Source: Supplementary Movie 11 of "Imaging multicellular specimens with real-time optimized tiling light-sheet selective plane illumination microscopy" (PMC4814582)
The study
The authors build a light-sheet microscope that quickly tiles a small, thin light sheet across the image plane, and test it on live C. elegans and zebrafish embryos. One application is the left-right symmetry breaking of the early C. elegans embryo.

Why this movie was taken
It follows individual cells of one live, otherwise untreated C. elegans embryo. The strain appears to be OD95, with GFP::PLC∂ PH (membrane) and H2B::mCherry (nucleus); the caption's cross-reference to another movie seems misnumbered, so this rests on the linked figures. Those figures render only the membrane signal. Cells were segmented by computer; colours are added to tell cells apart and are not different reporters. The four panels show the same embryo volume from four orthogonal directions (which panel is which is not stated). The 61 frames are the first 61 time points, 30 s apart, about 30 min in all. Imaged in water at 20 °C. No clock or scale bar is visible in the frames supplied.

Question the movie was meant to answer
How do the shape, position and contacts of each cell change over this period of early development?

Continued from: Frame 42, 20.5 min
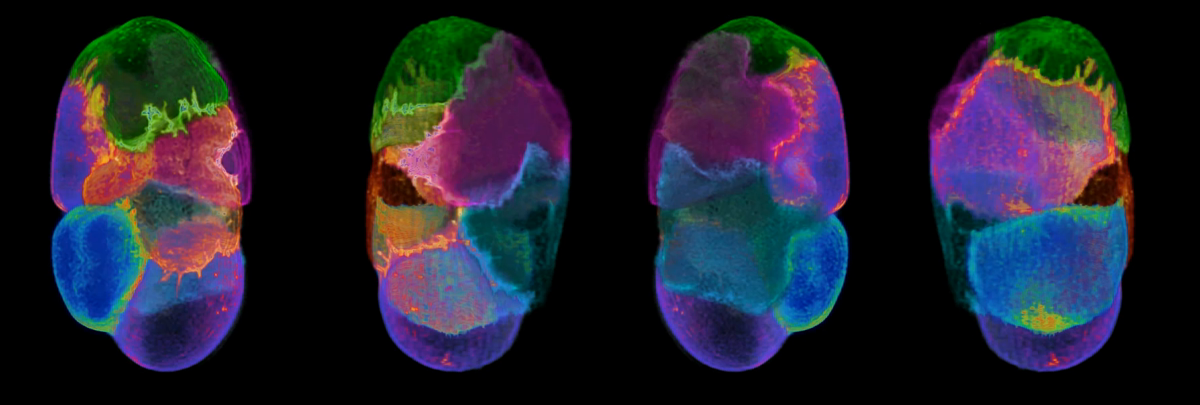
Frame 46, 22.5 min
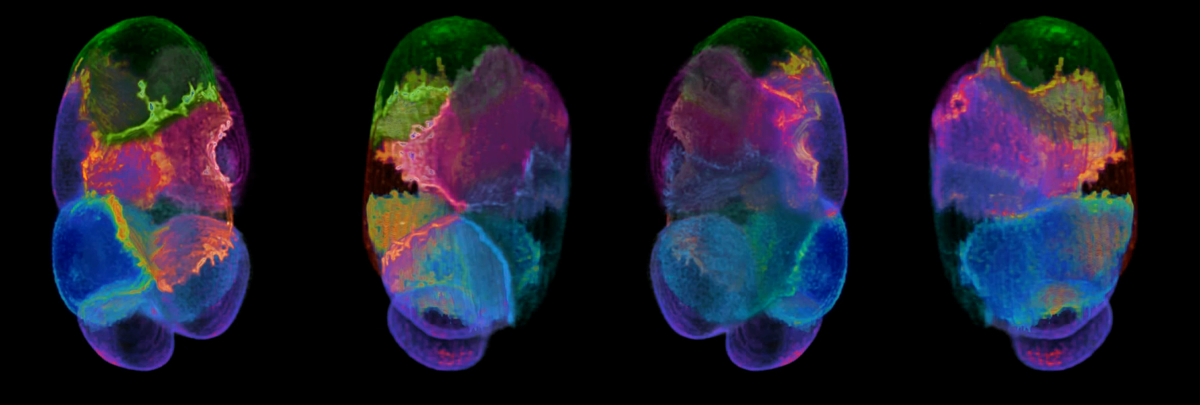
P2, the sister of EMS, is now cleaving. Its chromosomes part at 21.0 min in a companion movie of this embryo, as it bulges beneath E; a notch opens in its free posterior surface by 21.5 min and is a deep cleft by 22.5 min. The cleft separates a smaller ventral lobe beside E, presumably the next germline cell P3, from a larger dorsal lobe, presumably C. In other work, P2 reverses its PAR polarity, placing P3 beside E, which fits this arrangement. As in EMS, ingression looks deepest from the unconfined surface. P2 is still rendered as one cell, so abscission is unproven.

The lobes reshape their neighbours: E's smooth curve against P2 becomes a corner by 21.5 min, with one face on each lobe. ABpl's long teeth on P2 shorten by 21.0 min as its margin tilts toward E, perhaps retracting as P2's tension rises; shorter ones persist dorsally. MS meanwhile widens its contact with ABpl, continuing its post-division spreading.

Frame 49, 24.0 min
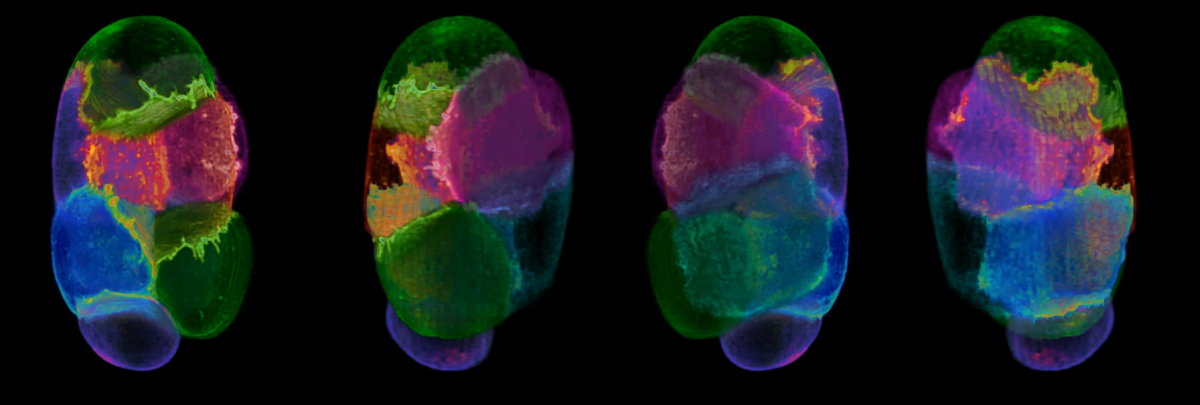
P2 has effectively divided, giving eight cells: ABal, ABar, ABpl, ABpr, MS, E, the larger dorsal daughter presumed C and the smaller germline daughter presumed P3. Their separate rendering at 24.0 min does not time abscission. As the cleavage finishes, the new junction seals: a contact-free window near E, C and P3 shrinks at 23.0 min and is gone by 23.5 min, while P3's patchy face on E becomes a continuous band. Ring closure followed by renewed adhesion probably draws these membranes together. P3's free surface stays domed and inherits P2's polar PH patch, bright at 23.5 min and faint by 24.0 min, so its spreading is confined to the contacts.

The AB granddaughters also tighten their packing, without a clear furrow. ABar fills the bay at the dorsal edge of its contact with ABpl, mostly by 23.0 min, and its stepped margin on ABpr becomes a smoother slope by 23.5–24.0 min. ABpr covers more of E's right flank. In a companion movie of this embryo, ABal and ABpl begin condensing their chromosomes at about 23 min, so their next mitosis has started. Teeth are prominent on the C–ABpl margin at 24.0 min, perhaps spreading protrusions, though the new segmentation may sharpen them.

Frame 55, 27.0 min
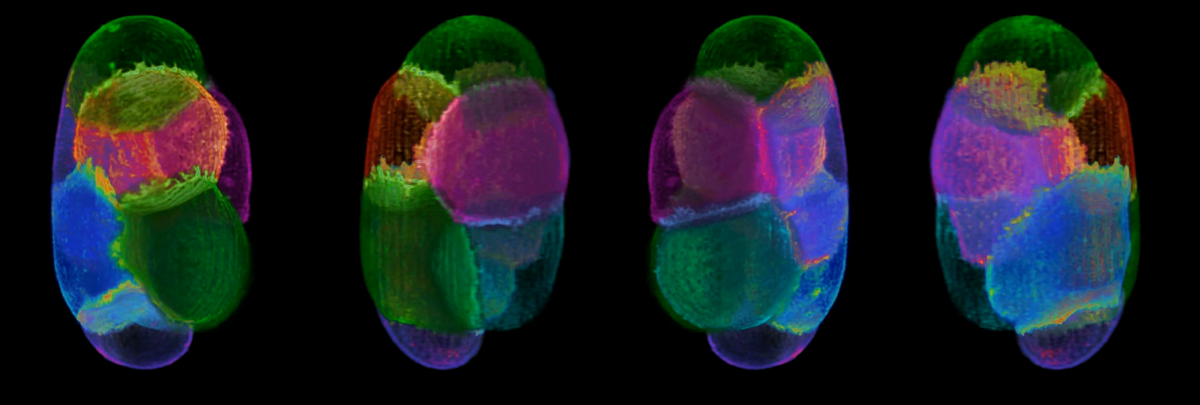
The eight cells now rearrange chirally, without a visible furrow. MS spreads onto the embryo's right flank and slides posteriorly beside E and over ABpr, steadily from 25.0 min, until by 26.5–27.0 min it largely hides ABar's right bulge in ventral view. E advances along ABpl on the left, so the MS–E junction tilts from nearly transverse to strongly oblique. C moves from dorsal toward left, covering part of E's flank and swinging its toothed margin on ABpl into a transverse band, while ABpr gains dorsal exposure.

These shifts partly resemble a roll of the whole embryo, but the MS–E tilt requires real neighbour sliding. In other work, chiral cortical flows and directed protrusions drive such twisting; neither is resolved here.

ABpl also pushes forward as ABal shifts rightward. ABar and ABpr become rounder, clearest at 26.5–27.0 min, and their margins smooth. The AB granddaughters are by now in mitosis: in a companion movie of this embryo ABal and ABpl have lined up their chromosomes by 27.0 min, and ABar and ABpr have condensed theirs slightly later, while MS, E, C and P3 remain in interphase. Mitotic stiffening would smooth their contacts and help displace the softer neighbours.

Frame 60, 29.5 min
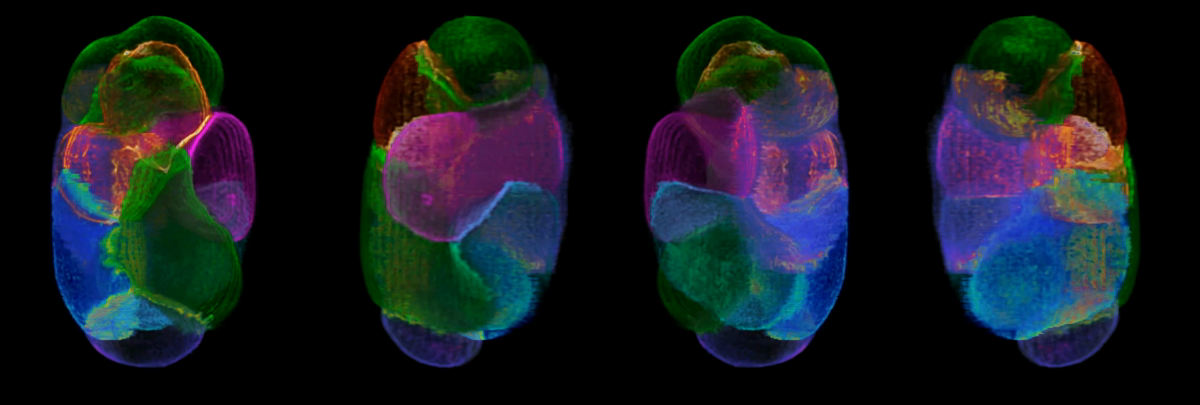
The four AB granddaughters now divide almost together. In a companion movie of this embryo all four, ABpr included, enter anaphase at 28.5 min. ABpl smooths its toothed margin on ABal from 28.0 min, as mitotic tension would do. By 29.0 min ABar elongates obliquely across the dorsal side and ABal's dome gains a shoulder. At 29.5 min a cleft splits ABpl into a dorsal-anterior lobe and a ventral-posterior one. ABal is clearly lobed and ABar indented; ABpr's profile becomes lobed too, though its furrow is the least clear. All are still rendered as single cells, so cytokinesis is unproven. The roughly 15 min since ABa and ABp cleaved fits the rapid, shared AB clock known from other work.

Their softer interphase neighbours probably yield: C narrows into a forward wedge between ABpl and ABar, its dorsal flank hollowed beside ABar, and its teeth on ABpl largely vanish by 29.5 min. ABpl's posterior lobe presses against E. MS, E, C and P3 show no clear furrow, and their nuclei remain in interphase.

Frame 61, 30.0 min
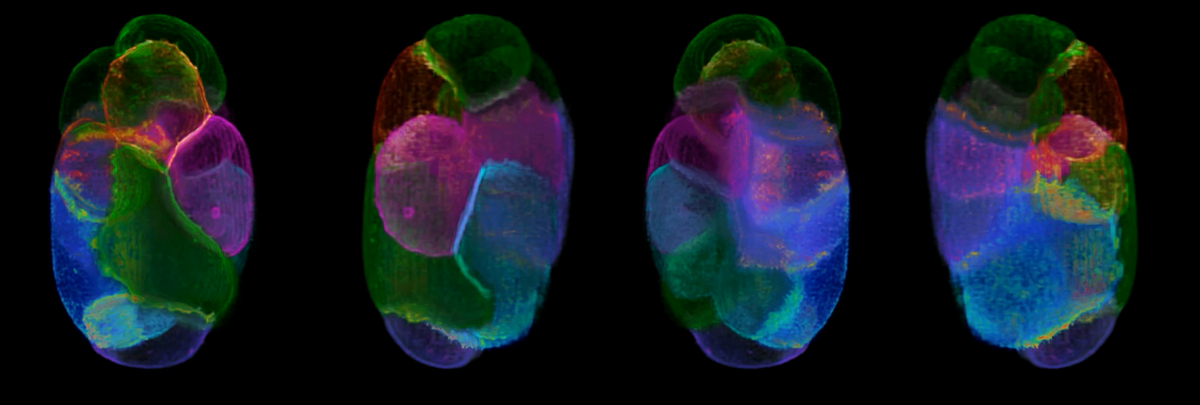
The AB granddaughters' cleavages deepen within 30 s, most clearly in ABar. Indented at 29.5 min, ABar now has a rounded posterior-left lobe set off from an anterior-right portion by a dorsal notch. ABpr presents a sharp corner to this notch along a straight edge, perhaps filling space as the furrow draws in. ABar's rounded lobe also advances posteriorly, and C's hollowed flank straightens into an oblique face, so C probably yields to the stiffer dividing cell.

ABpl's lobes round apart, leaving ABar in view through a sharply bounded window between them. ABal's lobes are more distinct too. MS loses most of its patchy overlap with ABal, so MS's margin shrinks to a narrow band; mitotic rounding probably peels this contact away. E's margin on ABpl slants back similarly.

ABpr's furrow remains hard to see, but it too is dividing: in a companion movie of this embryo its separated chromosomes are decondensing, like those of the other three, as cells reach telophase. All four are still rendered as single cells, so the movie ends before cytokinesis can be shown.

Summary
The early embryo builds its body plan by dividing asynchronously inside a confining eggshell, so each division changes neighbours' shapes and contacts. The movie runs from three cells to the start of the eight-to-twelve-cell transition; identities come from arrangement and division order, and a companion movie of the same embryo supplies nuclear stages. P1 furrowed at 1.5–2.0 min, and its daughters EMS and P2 appeared partitioned by 3.0–4.0 min. ABp probably engulfed the H2B-bearing polar body near 5.5 min. Contacts then spread and were traded while ABa and ABp passed through prophase. ABa cleaved at 13.5 min and ABp about 0.5–1 min later, their daughters skewed along the long axis in the same sense. EMS cleaved at 18.5–20.5 min into presumed MS and E, then P2 at 21.5–24.0 min into presumed C and P3. The eight cells rearranged chirally to 27.0 min, and all four AB granddaughters were dividing by 28.5–30.0 min, although ABpr's furrow stayed hard to see. Cells generally rounded or smoothed in mitosis and spread afterwards, probably as cortical tension rose and fell against adhesion. Chiral flow drives the skew in other work (PMC4269833) and marks early AB but not P/EMS divisions (PMC7394549); it was not visible here.

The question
The movie answers this partly. Shape and position are clear: cells elongate, round, cleave and spread again, while the loosely packed three- and four-cell embryo of 0.0–7.0 min becomes a skewed, compact packing by 16.0 and 30.0 min. Contacts change in four ways: ABp trades ABa contact as EMS advances, during AB prophase (7.0–9.5 min); ABar–ABpl contact arises from the skewed divisions (14.5–18.0 min); sisters touch little as their ring closes and then rebuild a face, clearest in ABpl–ABpr (17.0–18.0 min); and MS slides beside E, tilting their junction (24.0–27.0 min). Handedness assumes unmirrored views with EMS ventral. Forces and signalling are not shown, whole-embryo roll may add to apparent movement, and segmentation makes fine edges and abscission times unreliable. The opening time point is shown twice, so labels run about 0.5 min late. One embryo cannot show variability.

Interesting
First, contact edges seem to follow the cell cycle: ABp and ABpl grew teeth after cytokinesis (3.5–4.0 and 17.0–18.0 min), ABp's contacts straightened as its chromosomes condensed (8.0–9.5 min), and ABpl smoothed in mitosis (28.0–29.5 min). Softening may briefly permit neighbour sliding. Confidence is moderate, because segmentation frays edges and ABp kept long spikes on ABa through metaphase. Image F-actin in unsegmented data and inhibit Arp2/3 acutely.

Second, furrows looked uneven: EMS and P2 apparently cut deepest from free surfaces (18.5–19.5 and 21.5–22.5 min), so neighbour adhesion may resist ingression. ABp argues against a simple rule, because its opening, about 9 µm wide at 15.0 min and under 4 µm at 16.0 min, lay away from EMS. Confidence is low to moderate. Track myosin in isolated blastomeres, alone or recombined with one neighbour.

Third, the germline lineage carried bright PH structures. A posterior-pole patch appeared on P1, flickered on P2 throughout and was passed to presumed P3 (23.5 min), while scattered puncta on P2 came and went (4.0–10.0, around 16.0 and 20.5–21.5 min). They could be PI(4,5)P2-rich folds or vesicles, or material lodged at the eggshell. Confidence is low, since each cell's rendering may exaggerate them. Compare raw intensities with a second membrane marker, then disrupt PAR polarity.

